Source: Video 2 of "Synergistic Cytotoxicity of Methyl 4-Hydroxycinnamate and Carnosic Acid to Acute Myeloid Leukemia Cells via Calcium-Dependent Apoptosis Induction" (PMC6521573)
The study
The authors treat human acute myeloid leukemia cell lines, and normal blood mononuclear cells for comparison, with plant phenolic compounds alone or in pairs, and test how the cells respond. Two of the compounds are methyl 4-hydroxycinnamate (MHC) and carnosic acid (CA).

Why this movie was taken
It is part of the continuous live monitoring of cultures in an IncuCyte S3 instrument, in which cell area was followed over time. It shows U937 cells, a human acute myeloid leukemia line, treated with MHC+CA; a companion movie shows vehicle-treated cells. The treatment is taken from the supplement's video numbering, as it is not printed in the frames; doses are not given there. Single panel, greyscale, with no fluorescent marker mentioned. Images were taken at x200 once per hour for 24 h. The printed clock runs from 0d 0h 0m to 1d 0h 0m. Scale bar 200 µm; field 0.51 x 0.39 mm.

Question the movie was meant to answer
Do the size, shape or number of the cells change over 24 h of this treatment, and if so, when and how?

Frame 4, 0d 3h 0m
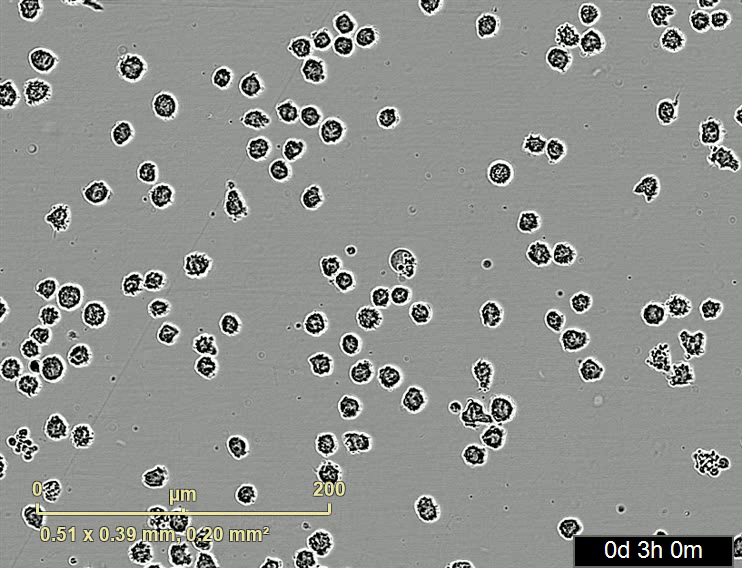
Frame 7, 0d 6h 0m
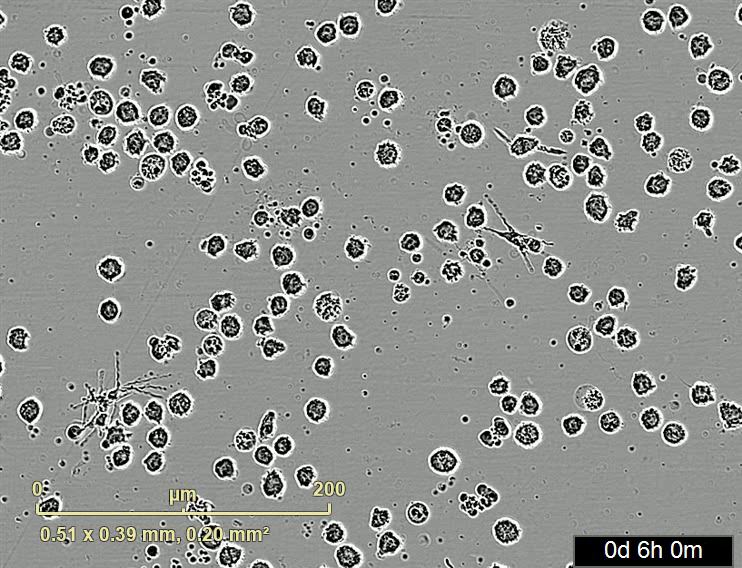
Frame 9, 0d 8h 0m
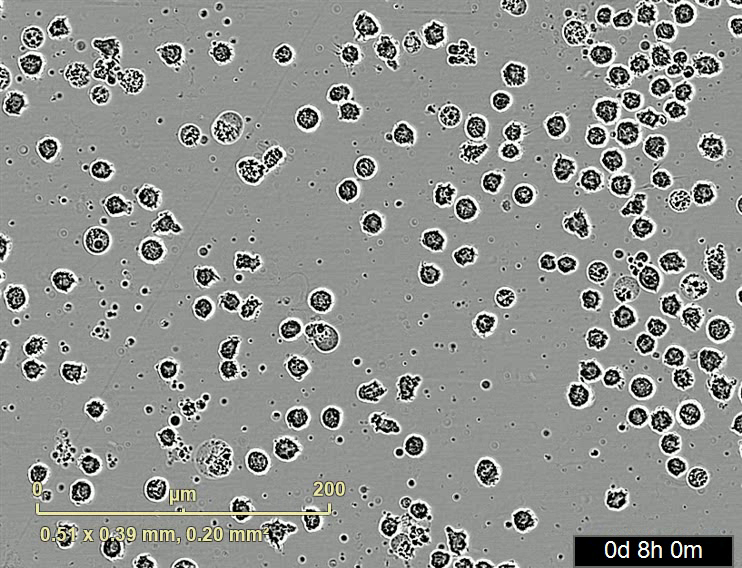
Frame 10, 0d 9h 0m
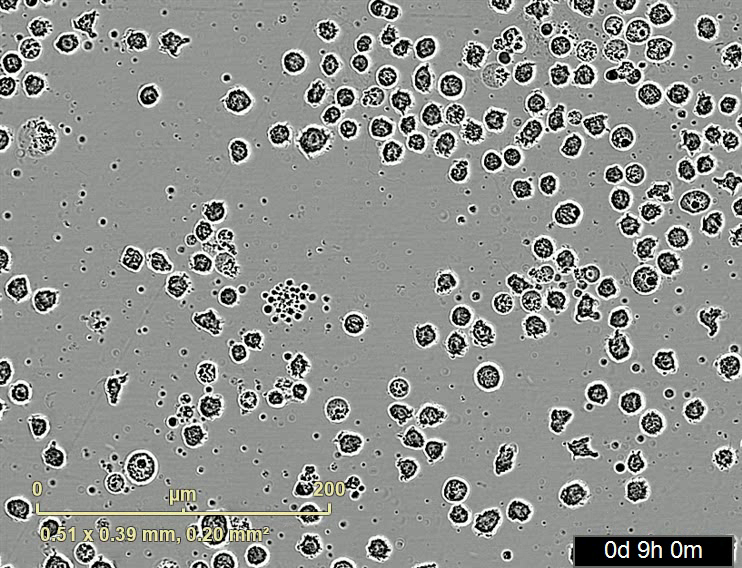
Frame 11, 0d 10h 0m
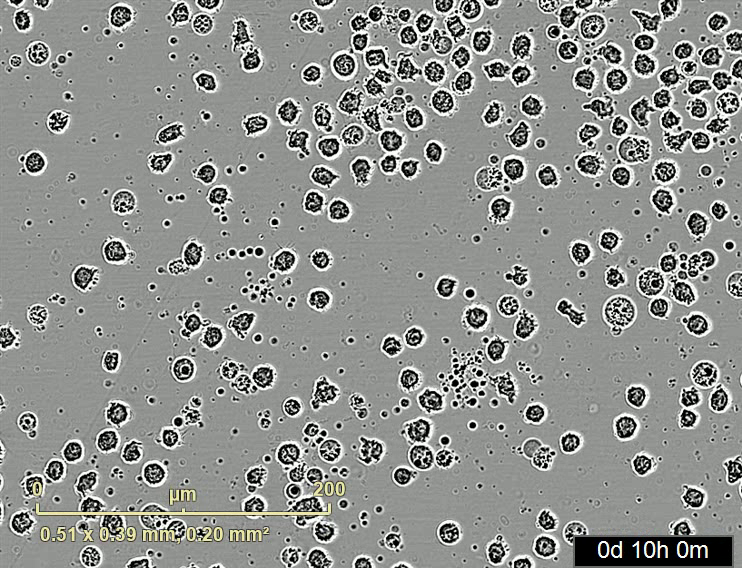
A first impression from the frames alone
Death comes as an early wave in a minority and then levels off, leaving a mostly compact population. Seen: vesicle clusters go from a couple to about ten between 3 and 6 h. Isolated fragments reach about 40 by 8 h and then stay near 35 to 60, although far more cells are in view later. Swollen cells peak at 7 to 10 h and then fall to about 6%. Most cells remain compact. Inference: fragments per cell in view therefore fall, as expected of fractional killing in which sensitive blasts die early and the rest tolerate or adapt, perhaps through Nrf2 induction or loss of active compound. Alternatives are dilution by intact cells drifting in, fragments hidden by crowding, and debris drifting out.

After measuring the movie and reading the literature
Early burst of leukemia-cell fragments, then a plateau
In one field of drug-treated leukemia cells, break-up into fragments is commonest between 3 and 12 hours and free debris then stops building up, but swollen, damaged-looking cells do not become rarer, and the fall in fragments per cell is partly caused by more cells gathering in view.

First, what cannot be shown. There is one treated field, no death dye, and hourly frames could not be linked, so the rate of dying per living cell is unmeasured. The first reader's swollen-cell decline came out against the claim. Supplemental Figure S2F, which plots this experiment, could not be opened.

The first reader saw death come as an early wave in a minority of treated U937 cells and then level off. Part holds. Free fragments climb from 24 at 3 h to 260 at 10 h, while vehicle never exceeds 30. Corrected for shrinking open ground, their density rises by 332 per mm2 per hour to 12 h and then shows no slope (-21 +/- 32). Viewing early fragments through late cell masks returned the true density on average, with wide scatter. Clusters of fragments fall relative to cells: 8 of 166 at 8 h, 6 of 335 at 15 h and 3 of 398 at 22 h, repeating a separate tile set (11 of 107 against 4 of 229). Crowding made the scoring only partly blind.

Part fails. Swollen, granular or ghost cells are 20/166, 45/335 and 60/398 at those hours, against 4/178 in vehicle. Bodies of 45-100 um2 rise slightly. The fall in fragments per cell, from about 2.4 to 1.3, is partly dilution: cells gather in the vehicle field as well, and in single frames at 8-12 h crowded blocks hold about 2 fragments per cell and sparse blocks about 3, although this is not so at 6 or 15 h.

The best reading is that break-up slows after about 12 h, overlaid by arriving cells. Dying need not have ended: swollen cells may be new deaths or lasting corpses. Sensitive versus tolerant cells, Nrf2 and compound loss are untested.

The paper's text reports a time-dependent rise in low-area U937 cells but neither levelling nor swollen cells; Figures 1 and 2 show other lines at end points. Fractional killing is well known for TRAIL (PMC4461398), and early calcium-linked apoptosis for the sister combination (PMC5077981). What is left is a description in one field: fragmentation slows while swelling persists. Caspase and permeability dyes in tracked cells, over several wells, would test whether this is a change in the form of death.

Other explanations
1. Pure dilution by arriving cells, rate of dying unchanged. For: a check influx, a check blocks. Against: arrival alone does not stop density per area from rising, and clusters fall in number too (8, 6, 3 per field). But arriving undamaged-looking cells could lower cluster share, and debris may be shared over a wider area. About 20%.
2. Fragments and clusters hidden, stuck to cells or taken up. For: at 24 h only 8% of the field is open; small bodies lie between crowded cells. Against: mask test, which does not model sticking or uptake. About 15%.
3. Fractional killing with tolerant survivors through Nrf2 or loss of compound. For: damage seen in a minority, plateau. Against: swollen share steady or slightly up. No marker, re-dosing or survivor test. About 20% for any one mechanism, as a sub-case of the best explanation.
4. Artefact of focus, exposure or splicing. Against: stable mean intensity (141-145) and flat vehicle counts under the same processing. Under 5%.

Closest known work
PMC6521573 (source, opened): same movie, rising low-area share; levelling and swollen cells not in the text.
PMC4461398 (opened, passages; nearest for the idea): fractional killing by TRAIL in tracked single cells, imaged 22 h with focus on the first 10 h; part of the cells die, the rest survive. Same kind of pattern; differs in stimulus, reporter and tracking.
PMC5077981 (opened, passages; nearest for the treatment): curcumin + carnosic acid, calcium-linked apoptosis of KG-1a at 7 h, calcium rise from 2 h. Differs: sister compound, no imaging time course in passages read.
PMC8615284 (opened, passages): related esters + carnosic acid, marked apoptosis at 8 h in KG-1a but not HL60, Nrf2 targets raised in HL60. No plateau or survivor test in passages read.
PMC4207462, PMC5785974: abstracts only, fractional killing.
Left as new: only the description, in one field, that cell break-up slows after about 12 h while swollen cells persist.

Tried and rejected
Simple thresholding merged crowded cells, so its fragment fall (136 to 14) is a crowding effect and was not used. Block correlation to link frames failed. The patch sample (swollen 21, 8, 8, 17, 4, 10, 10% at 5, 8, 10, 13, 16, 20, 24 h; 30 patches each) shows no clear trend and undersamples ghosts. Body segmentation over-splits ghosts; its 10-45 um2 share went 32-38% at 7-11 h to 21-26% at 17-24 h, which favours the first reader but is open to dilution and crowding. A tile permutation for raw clusters per tile was coded wrongly (p 1.0) and is not used. Supplement image not viewable. Search for a U937 kinetic plateau found no match.

